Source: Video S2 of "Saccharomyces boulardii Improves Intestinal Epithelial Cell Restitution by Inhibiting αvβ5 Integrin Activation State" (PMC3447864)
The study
The authors scratch confluent monolayers of HCT-8/E11 cells, a human colonic adenocarcinoma line that forms polarized sheets joined by tight junctions, and film the cells beside the wound. They test what the culture supernatant of the probiotic yeast Saccharomyces boulardii (SbS) does to cell movement, and whether integrins, the cell-surface receptors for extracellular matrix, are involved.

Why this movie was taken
It belongs to the test of the αv integrin subunit. The monolayer was wounded with a sterile toothpick and incubated with SbS. The caption says "with or without" a function-blocking anti-αv antibody, given 1 h before wounding and during migration; the file is one unlabelled panel, most likely the antibody condition, but this is not certain. Phase contrast, no fluorescent marker, 10× objective, temperature- and CO2-controlled chamber. The cell-free band across the field is the wound. One image every 5 min for 5 h (61 frames). No clock or scale bar in the frames.

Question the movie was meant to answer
How do the wound edges and the cells near them behave over 5 h in SbS when αv integrin is blocked?

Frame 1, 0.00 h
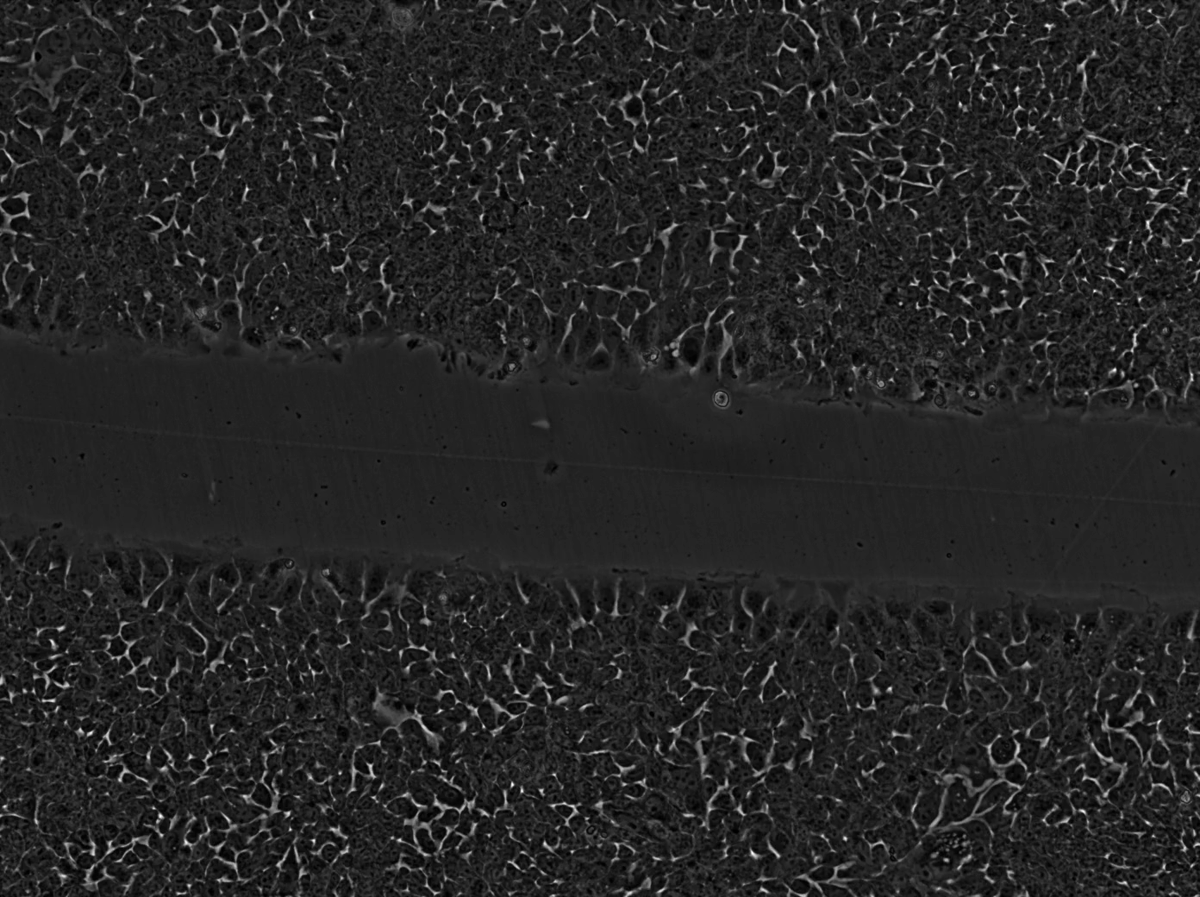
Two HCT-8/E11 epithelial sheets face each other across a strip that the toothpick has just cleared of cells. In an intact sheet, tight and adherens junctions hold neighbours together while integrins anchor their bases to matrix. Wounding gives edge cells a free side. In other epithelia, Rac-driven actin polymerization then pushes out lamellipodia, new integrin adhesions give them grip, and junctions transmit the pull to followers, so the sheet advances as a unit. αv integrins, paired with various β subunits, bind matrix proteins such as vitronectin and fibronectin. If SbS-driven movement needs that grip, the antibody should slow or stall the edges; if other integrins, such as β1 partners of α2 or α5, suffice, the gap should still narrow.

At this point the wound is fully open, its bed bare apart from specks and scratch marks. Behind it the cells are tightly packed, with phase-bright borders outlining many of them. The edges are fairly straight, without leader-cell fingers. A thin, flat rim fronts much of the lower edge, and cells behind it are stretched toward the gap, so spreading has probably begun already. Rounded, refractile cells along the upper edge are probably injured by the scratch. Whether the sheets migrate cannot be judged from one frame.

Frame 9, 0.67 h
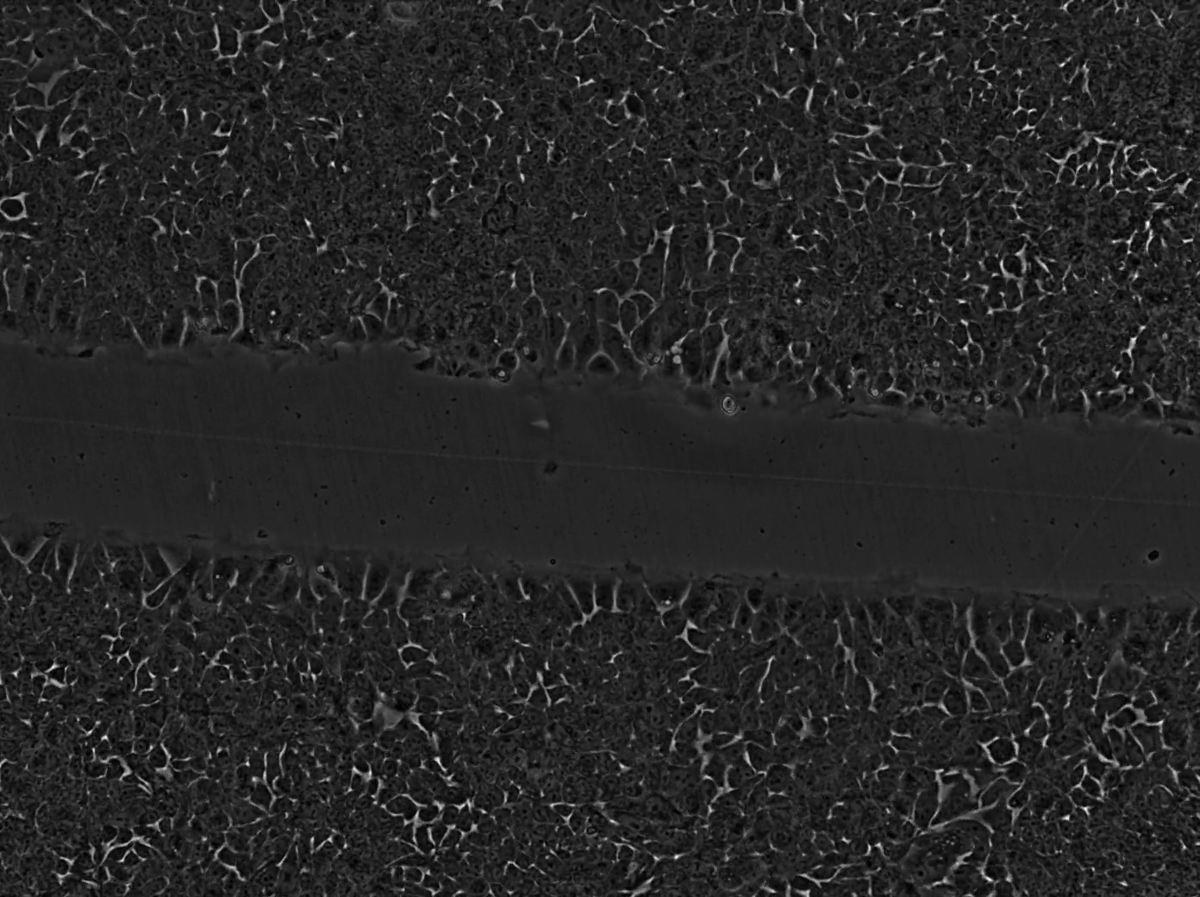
Both epithelial sheets are reorganising behind their free edges, but they have hardly begun to close the wound. Measured against the fixed scratch marks in the bed, the upper edge has crept forward by about a quarter of a cell width, and the lower edge by rather less. Both fronts stay nearly straight, with no leader-cell fingers.

Just behind the edges, more cells have drawn out toward the gap, with long borders perpendicular to the wound in parts of both sheets. Edge cells are probably protruding and pulling on followers through intact junctions, since the sheets show no tearing. Further back, many phase-bright borders have faded, which suggests cells flattening as tension falls or spreads, though a slight focus change could contribute.

If αv is blocked here, other integrins are probably supplying enough grip for this early stretching. A normal lag after wounding is a weaker explanation for the slow start: in the authors' companion movie of SbS with no antibody mentioned, both edges have already advanced about half a cell width by this time. That is one other well, so it supports but does not prove weakened grip.

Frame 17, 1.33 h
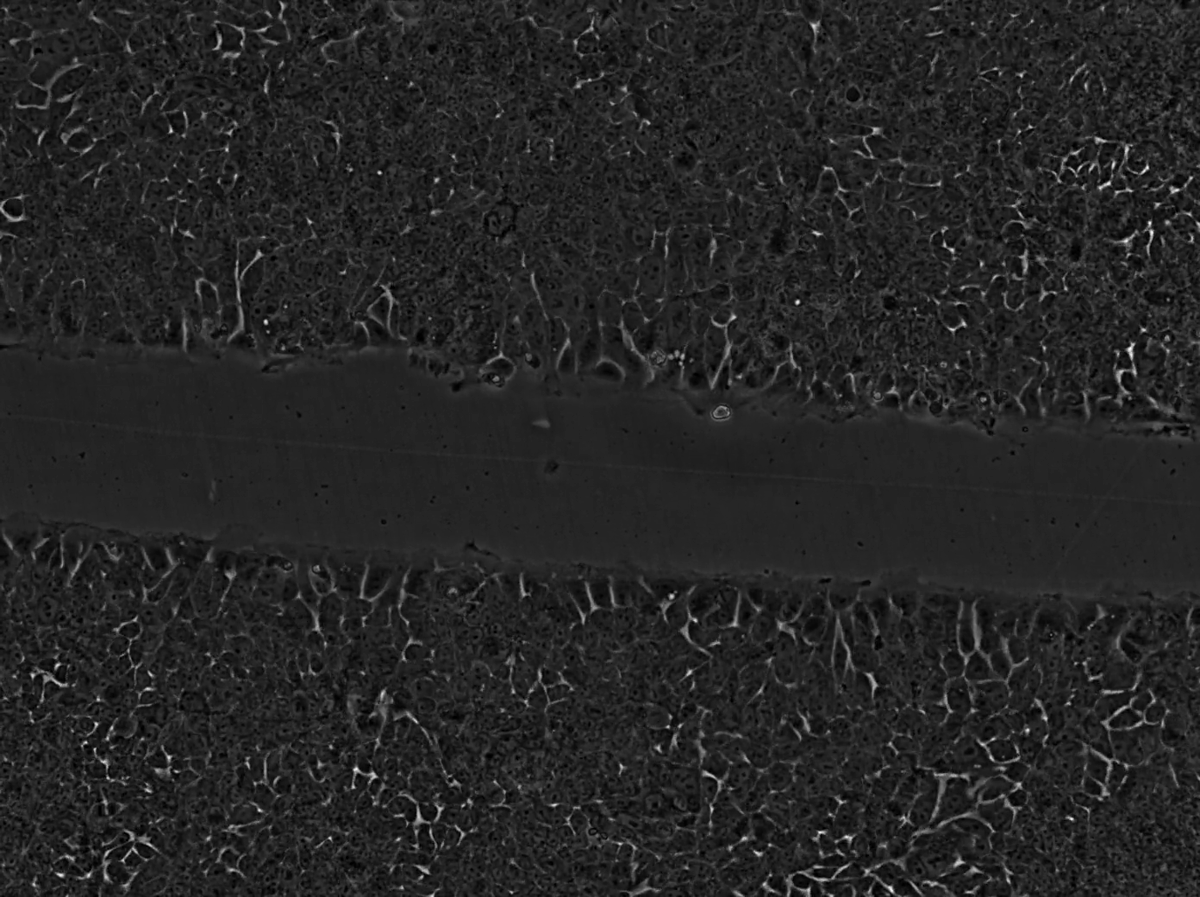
The upper sheet is still creeping into the wound as a continuous front, and the lower sheet follows at a little over half that rate. Against the fixed scratch marks, the upper edge gained about a quarter of a cell width in 40 min, steadily and with no burst. The cells behind move too, less with each row: those just behind the front have kept pace best, while cells about five rows back have barely shifted, so the sheet is stretching. A rounded cell on the upper edge moved forward by a similar distance, probably carried by the sheet beneath it. Neither edge has formed leader fingers or shed cells into the gap, so junctions are probably still spreading the pull.

Phase-bright borders have faded progressively many rows behind the upper edge, but persist in patches and along stretched cells at both fronts. This unevenness favours flattening and spreading of followers over a focus change alone, though focus may contribute.

If αv is blocked, edge cells can still gain ground, probably through other integrins. The companion SbS movie, with no antibody mentioned, closes more than twice as much gap by this time, so weakened traction is likelier than a continuing lag, although wells can differ.

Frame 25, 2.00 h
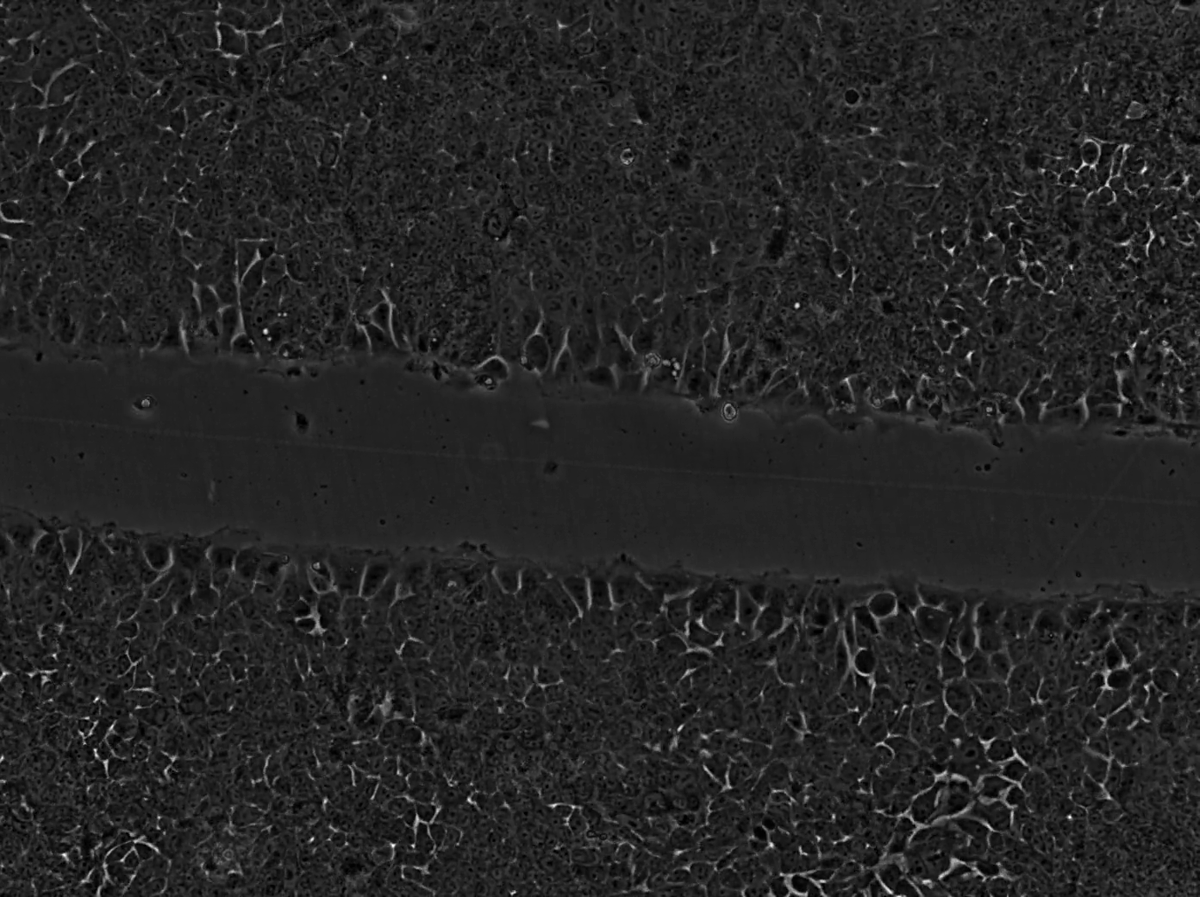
Both sheets are still inching into the wound, now at similar speeds, while cells behind the fronts divide. Measured against the scratch marks, each front gained about a fifth of a cell width in 40 min; the upper sheet has slowed slightly and the lower one has caught up in rate. Small bodies and a loose clump over the bed arrive within single frames and shift or vanish, so they are drifting detached cells or debris, not migrants.

In both sheets, scattered cells become broad, dark and round with a bright outline, and at least seven split between consecutive frames into two small daughters separated by a bright line. This is mitosis: elsewhere, epithelial cells round against their neighbours by contracting their actomyosin cortex and raising internal pressure (PMC4696517). The large rounded cells now standing behind the lower edge are therefore probably mitotic as well.

The fronts remain continuous, and followers within a few rows still move with them, so protrusion is being converted into advance, though slowly. That fits weakened αv-dependent grip if the antibody is present. The rounded cell on the upper edge has now slipped sideways, so it is probably loosely attached and a poor tracer of the sheet, contrary to my earlier reading.

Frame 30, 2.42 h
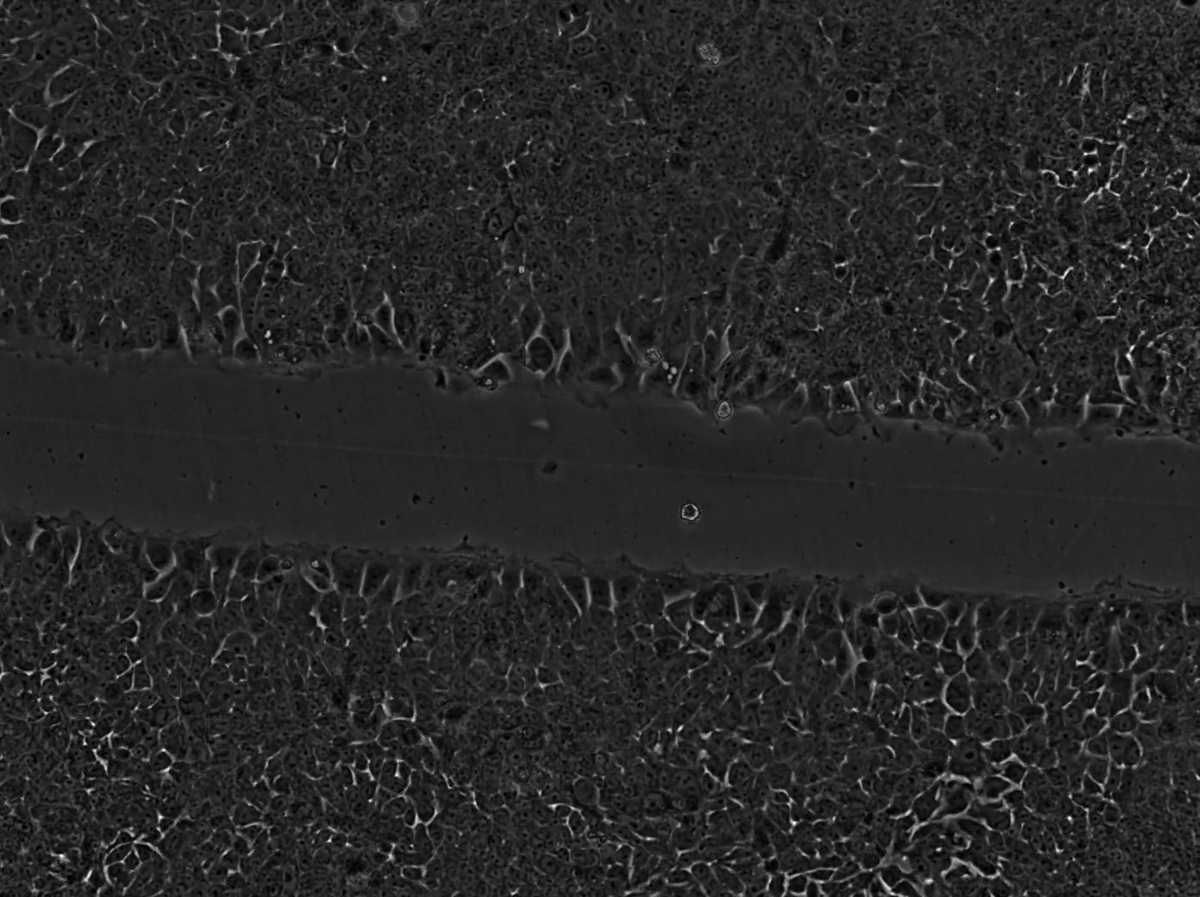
Both sheets keep dividing and changing shape while they creep into the wound. Against the scratch marks, each front gained about a tenth of a cell width in 25 min. Thin, uneven margins persist on both edges, so edge cells are probably still protruding. On one stretch of the lower margin a thin lamella now reaches about half a cell width or more ahead of its flanks, and the borders of the cells behind it have begun to converge on it.

The rounding seen behind the edges is mitotic. A round cell about three rows behind the lower edge cleaved at about 2.08 h into two small dark daughters that then flattened over 20-30 min. In the upper sheet another rounded cell showed a dark bar across its middle, a metaphase plate, which separated at about 2.33 h and was followed by two daughters. At least four others divided. Some round cells at the lower edge have not yet divided, and more cells there have acquired bright polygonal outlines.

The refractile body now over the bed travelled from above the upper sheet, across its edge and into the gap, far too fast for crawling, so it is a loose, drifting cell.

Slow advance that continues past 2 h fits αv blockade, but the antibody's presence is still an assumption.

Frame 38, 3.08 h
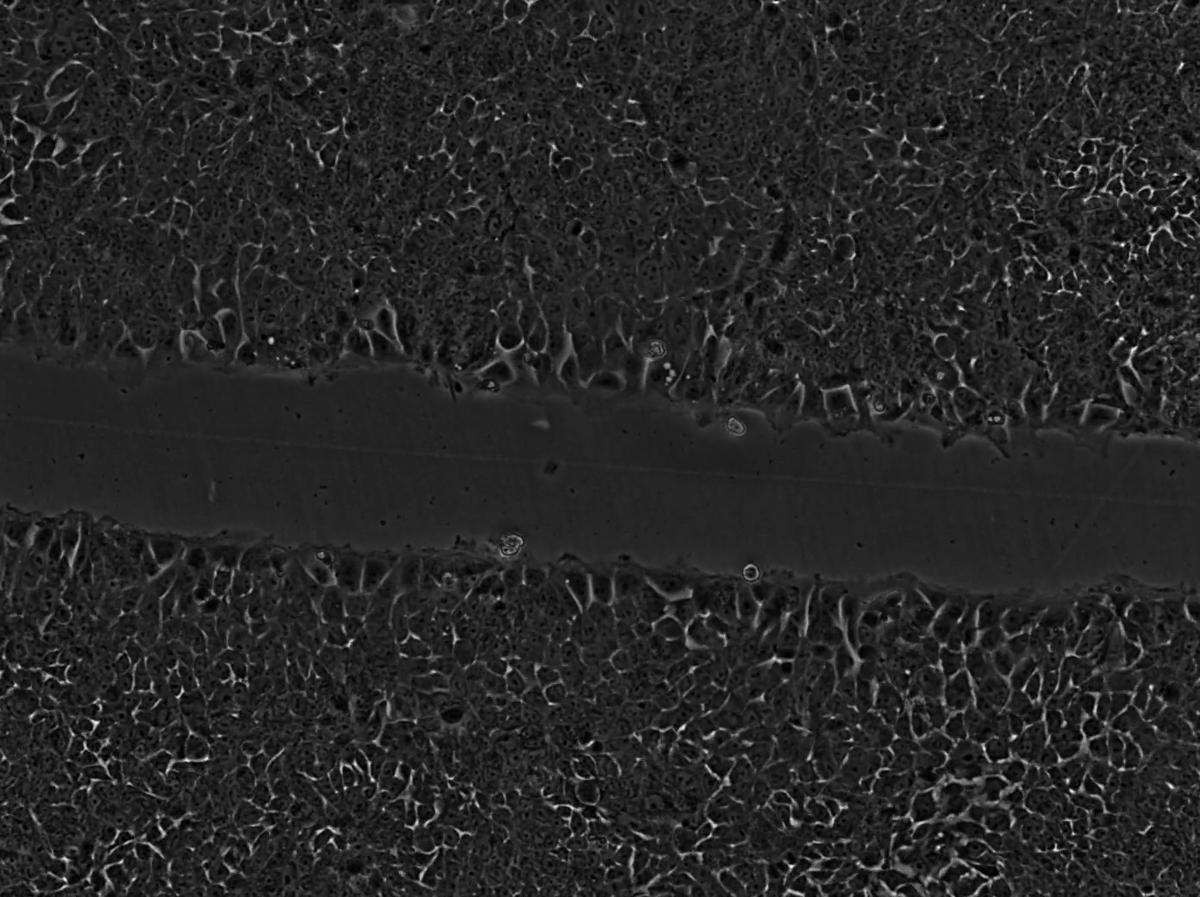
Both sheets are still inching into the wound while many of their cells divide. Against the fixed bed marks, each front gained roughly a tenth to a fifth of a cell width in 40 min, a slow and uneven advance. Along one stretch of the upper front, edge cells extend short, pointed tips separated by shallow concave arcs. These tips probably mark local adhesions, with tension between them, but they have not become leader fingers. The thin projection on the lower margin persists, and cell borders converge more clearly behind it.

At least ten divisions fall in this interval, some in the edge rows of both sheets. Two rounded cells just behind the lower edge, including the largest one, split at about 2.67-2.75 h into daughter pairs that then became angular and flat. Cells within a row or two of the gap can thus detach partly, divide and respread without leaving a hole in the front.

Bright borders are returning, in the lower sheet nearly to their starting extent but only partly in the upper, so the earlier flattening was not permanent; renewed thickening or a focus shift could explain this.

A loose clump crossed from the upper edge to the lower one within about 15 min, so it drifted rather than migrated. If αv is blocked, residual grip probably comes from other integrins or incomplete inhibition.

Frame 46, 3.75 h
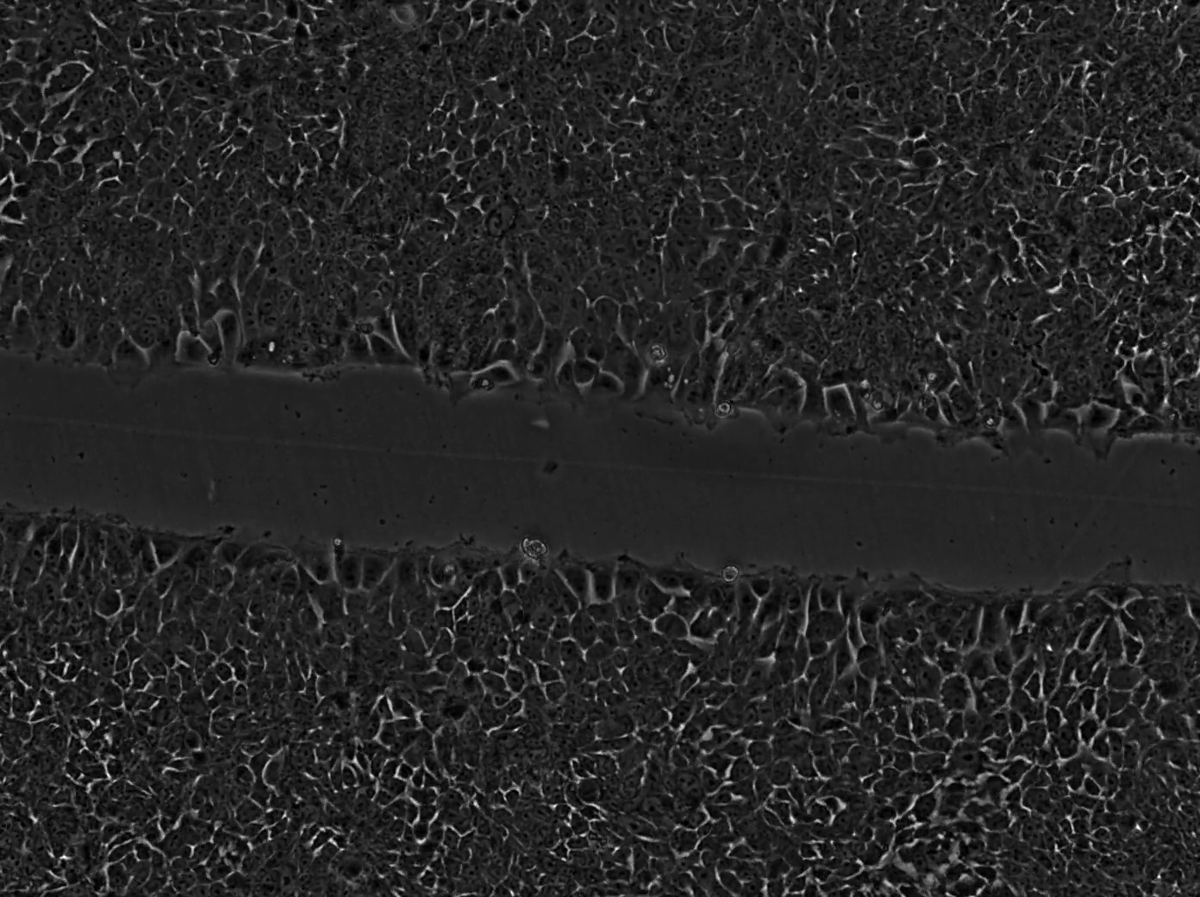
Both sheets are still protruding, and each front gained only about a tenth of a cell width in 40 min against the bed marks. The pointed tips on the upper edge have largely shortened, while another tip stands out farther along, so these contacts are short-lived. The projection on the lower margin behaves differently: it sharpened and lengthened until its tip stood about a cell width or slightly more ahead of its flanks, with one wedge-shaped edge cell at its base and the borders of several followers converging on it. That cell has probably found a firmer local foothold and is carrying tension back through its junctions, but its neighbours have not been drawn out into a finger.

Behind the fronts, stretched borders persist, and bright polygonal outlines have spread through many rows of the lower sheet. Cells there are probably thickening or contracting while still joined, although focus may add to the brightness. At least five more cells in the two sheets rounded and split into daughter pairs, so some of the round outlines are mitotic. The sheets show no wide tearing, so lost cohesion is an unlikely cause of the slow movement.

Active edges with poor advance fit weakened αv-dependent grip, if the antibody is present. Insufficient protrusive drive would look similar.

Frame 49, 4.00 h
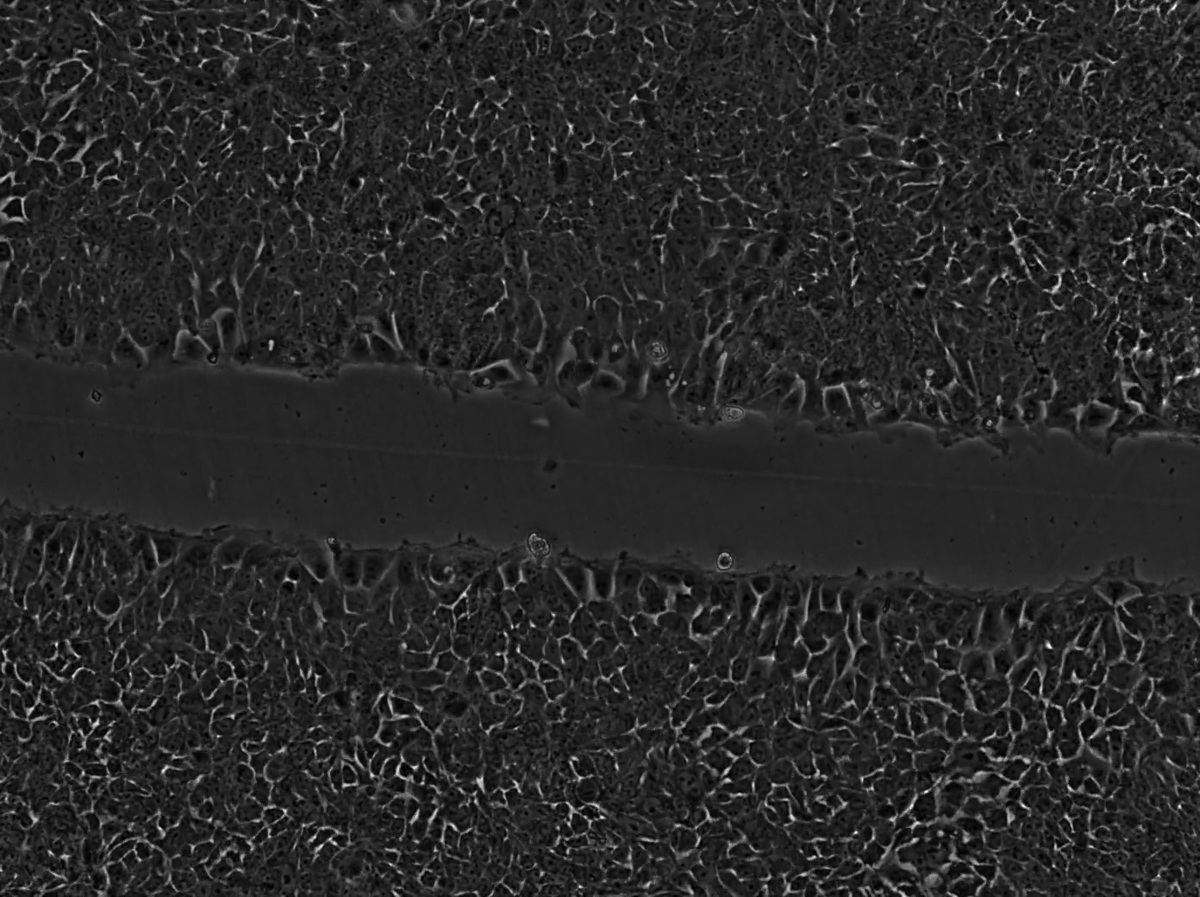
Both sheets keep probing the bed with small protrusions, but neither front gains more than a sliver of a cell width in these 15 min. On the upper front, short pointed tips stand out a little more along one stretch, while most of the margin has not moved against the bed marks.

The projection on the lower margin has persisted without lengthening and now looks wider at its base, while the borders of the cells behind it still converge on it. These cells are probably being held in by a local adhesion that carries tension through junctions, although it has not become a leader finger. Elsewhere just behind the lower edge, an elongated cell has split into two daughters stacked toward the gap, so cells close to the front are still dividing within the stretched rows.

A rounded cell on the lower rim shifted about half a cell width into the gap, mostly in the last few minutes, while the margin beneath stayed put. It is probably loosely attached.

If αv is blocked, remaining integrins may supply scattered footholds, too few to move the sheet quickly.

